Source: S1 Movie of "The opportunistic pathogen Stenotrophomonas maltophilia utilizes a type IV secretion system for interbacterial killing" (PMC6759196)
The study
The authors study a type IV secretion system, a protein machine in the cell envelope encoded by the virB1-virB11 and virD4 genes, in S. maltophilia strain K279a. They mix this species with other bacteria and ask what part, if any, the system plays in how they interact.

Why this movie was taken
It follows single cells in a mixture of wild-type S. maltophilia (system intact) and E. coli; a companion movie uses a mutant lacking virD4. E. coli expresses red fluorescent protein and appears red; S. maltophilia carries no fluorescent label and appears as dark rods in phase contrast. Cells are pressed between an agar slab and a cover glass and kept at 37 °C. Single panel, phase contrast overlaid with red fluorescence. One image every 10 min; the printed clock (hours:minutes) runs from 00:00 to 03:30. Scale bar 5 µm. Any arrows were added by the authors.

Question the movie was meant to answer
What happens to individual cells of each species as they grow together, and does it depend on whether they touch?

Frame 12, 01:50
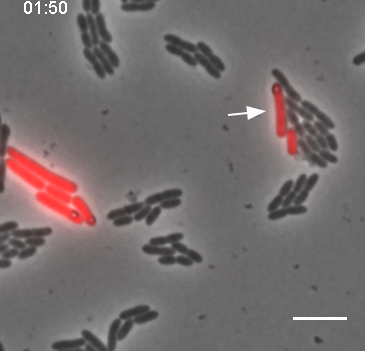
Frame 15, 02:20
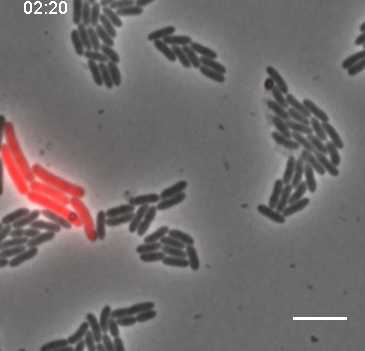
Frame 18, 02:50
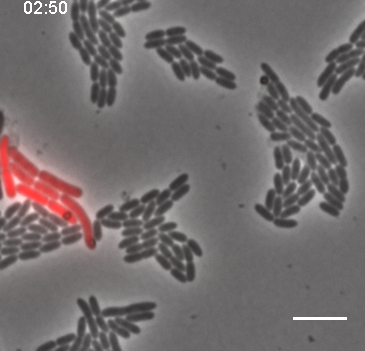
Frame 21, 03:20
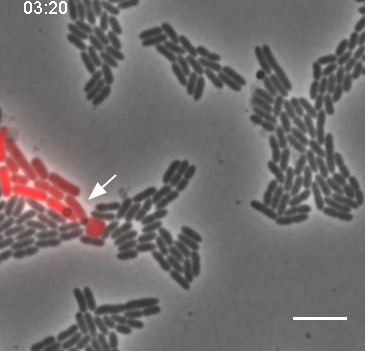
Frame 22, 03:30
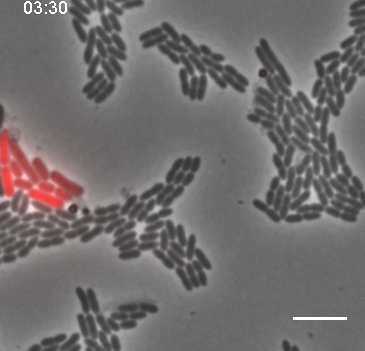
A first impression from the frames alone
E. coli loses rod shape only in the half whose pole S. maltophilia had touched longest. Frames: one S. maltophilia rod reaches this pole at 02:10 and stays beside it through 03:10. At 03:20 that half alone is a squat body about two rods wide, still full of red protein, while the inner half stays a rod. By 03:30 both are gone. Knowledge: an E. coli that rounds while keeping its cytoplasm has probably lost peptidoglycan strength before its inner membrane. Inference: either wall damage was confined near the contact, or a septum had closed and only the contacted daughter had collapsed. A freely diffusing periplasmic enzyme would be expected to affect the whole undivided cell, so the sharp boundary is informative. The roughly 70 min from contact to ballooning suggests rare delivery or slow damage. Two S. maltophilia groups also converge here, so squeezing may have contributed.

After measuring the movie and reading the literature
Attacked E. coli balloons before bursting
One E. coli cell touched at its outer end by Stenotrophomonas swelled there into a ball that still held its red protein while the inner part stayed rod-shaped, and both had burst ten minutes later; one cell cannot show that the damage began where the cells touched.

The main test is missing: one ballooned cell cannot show whether bulges start where the attacker touches. What can be checked is whether the ballooning is real and how it was reached.

It is real. A long curved E. coli at the colony edge is touched at its outer pole from 02:10. It is a smooth rod of about 66 px, or 6 um, at 03:10. At 03:20 a squarish ball about 1.8 um across sits at its outer end, as red as the remaining rod, so the inner membrane still held. By 03:30 both are gone. This is 1 of 7 E. coli losses in the movie; one other leaves a wide pale ghost, and five show no swollen stage at this sampling.

The phrase 'only that half' is not secure. A dark inclusion marks the outer pole to 03:10. A matching body then lies at the rod/ball junction and remains as debris. No septum is visible at 03:00, although the same measure shows a sister's septum. This leans towards one compartment bulging, but 03:10 is blurred and a septum could have closed afterwards. I tested whether dye moved into the ball. Its share rises under every background choice, yet total red also rises 19-35% while neighbours dim, so this test is inconclusive.

Contact is not the only difference between the two ends. A second S. maltophilia group touches the outer half by about 02:50, that end is the old pole, and the inner half lies mostly among E. coli. An adjacent E. coli died in the same interval, so joint loss of rod and ball is weak evidence. Drugs that act on the whole cell also give local bulges; the sharp boundary says little about toxin spread.

Swelling before loss recurs in few cells: one S. Typhi, one P. aeruginosa and probably two K. pneumoniae. None clearly copies the ball-plus-rod form. The one delta-virD4 colony opened shows neither loss nor swelling, which weakens squeezing as sole cause, though crowding was not matched. Wall loss and the effector remain inferred.

The paper reports contact-dependent lysis and arrows this cell; I found no description of ballooning, and Fig 1E stops at 02:20. The nearest paper opened shows X. citri rounding through its own T4SS wall hydrolase. What is left as new is a few swollen targets, a known kind of death in another pairing.

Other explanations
1. Septum closed between 03:00 and 03:20 and only the contacted daughter ballooned first (about 35%). For: long cell, near-halfway boundary, adjacent cell also died then. Against: no septum at 03:00; no sharp frame tests the last 20 min.
2. Whether one compartment or two, the bulge site may be unrelated to contact (old pole, inclusion, future septum or free space). Not excluded; overlaps both readings. For: a whole P. aeruginosa cell rounded among surrounding S. maltophilia; X. citri cells often fail while dividing; drugs acting on the whole cell give local bulges.
3. Squeezing by converging groups alone (about 10%). For: squarish ball pressed by rods. Against: crowded E. coli in the one delta-virD4 colony stay rod-shaped, but crowding was not matched.
4. Imaging artefact or overlap (about 2%). Against: phase and red agree and debris follows.
Remaining probability: other causes.

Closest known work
Nearest: PMC10933484 (passages opened). X. citri lacking an immunity protein turns from rod to sphere as membranes fail, through T4SS peptidoglycan hydrolase XAC2609, in isolated and touching cells, often during division. Same: rounding linked to a T4SS wall effector. Differs: self-intoxication, no attacker. Left as new: only a few swollen target cells in S. maltophilia attack; a bulge-to-contact link is not shown.
PMC9927483 (passages opened): E. coli expressing a type VI wall-degrading effector turns spherical then bursts; differs, expressed inside.
PMC8372035 (passages opened): beta-lactam wall defects give a local bulge, minutes of swelling, then lysis; differs, drug.
PMC7286519 (passages opened): X. citri T4SS contact-dependent lysis; no rounding in the passages seen.
PMC9270033 (passages opened): amidase effector; nothing seen on bulge location.
PMC6759196: the source.

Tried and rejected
Dye-share test: the outer share rises under all five backgrounds, but total red also rises 19-35% while neighbours fall 4-8%, so I no longer use it as evidence. Axial width trace: unusable where cells touch. Automated red-loss detector: found the known S1 losses but many S5 hits were drift, so crops were judged by eye. An apparent swelling at lower left in S2 frame 26 is unlabelled S. maltophilia out of focus; my zoom missed it and it was not resolved. Dye concentration cannot separate swelling from flattening of the ball. Not run: relation of bulge site to contact site over many cells; faster imaging, wall or membrane dye, effector mutants and matched crowding are not in these movies.

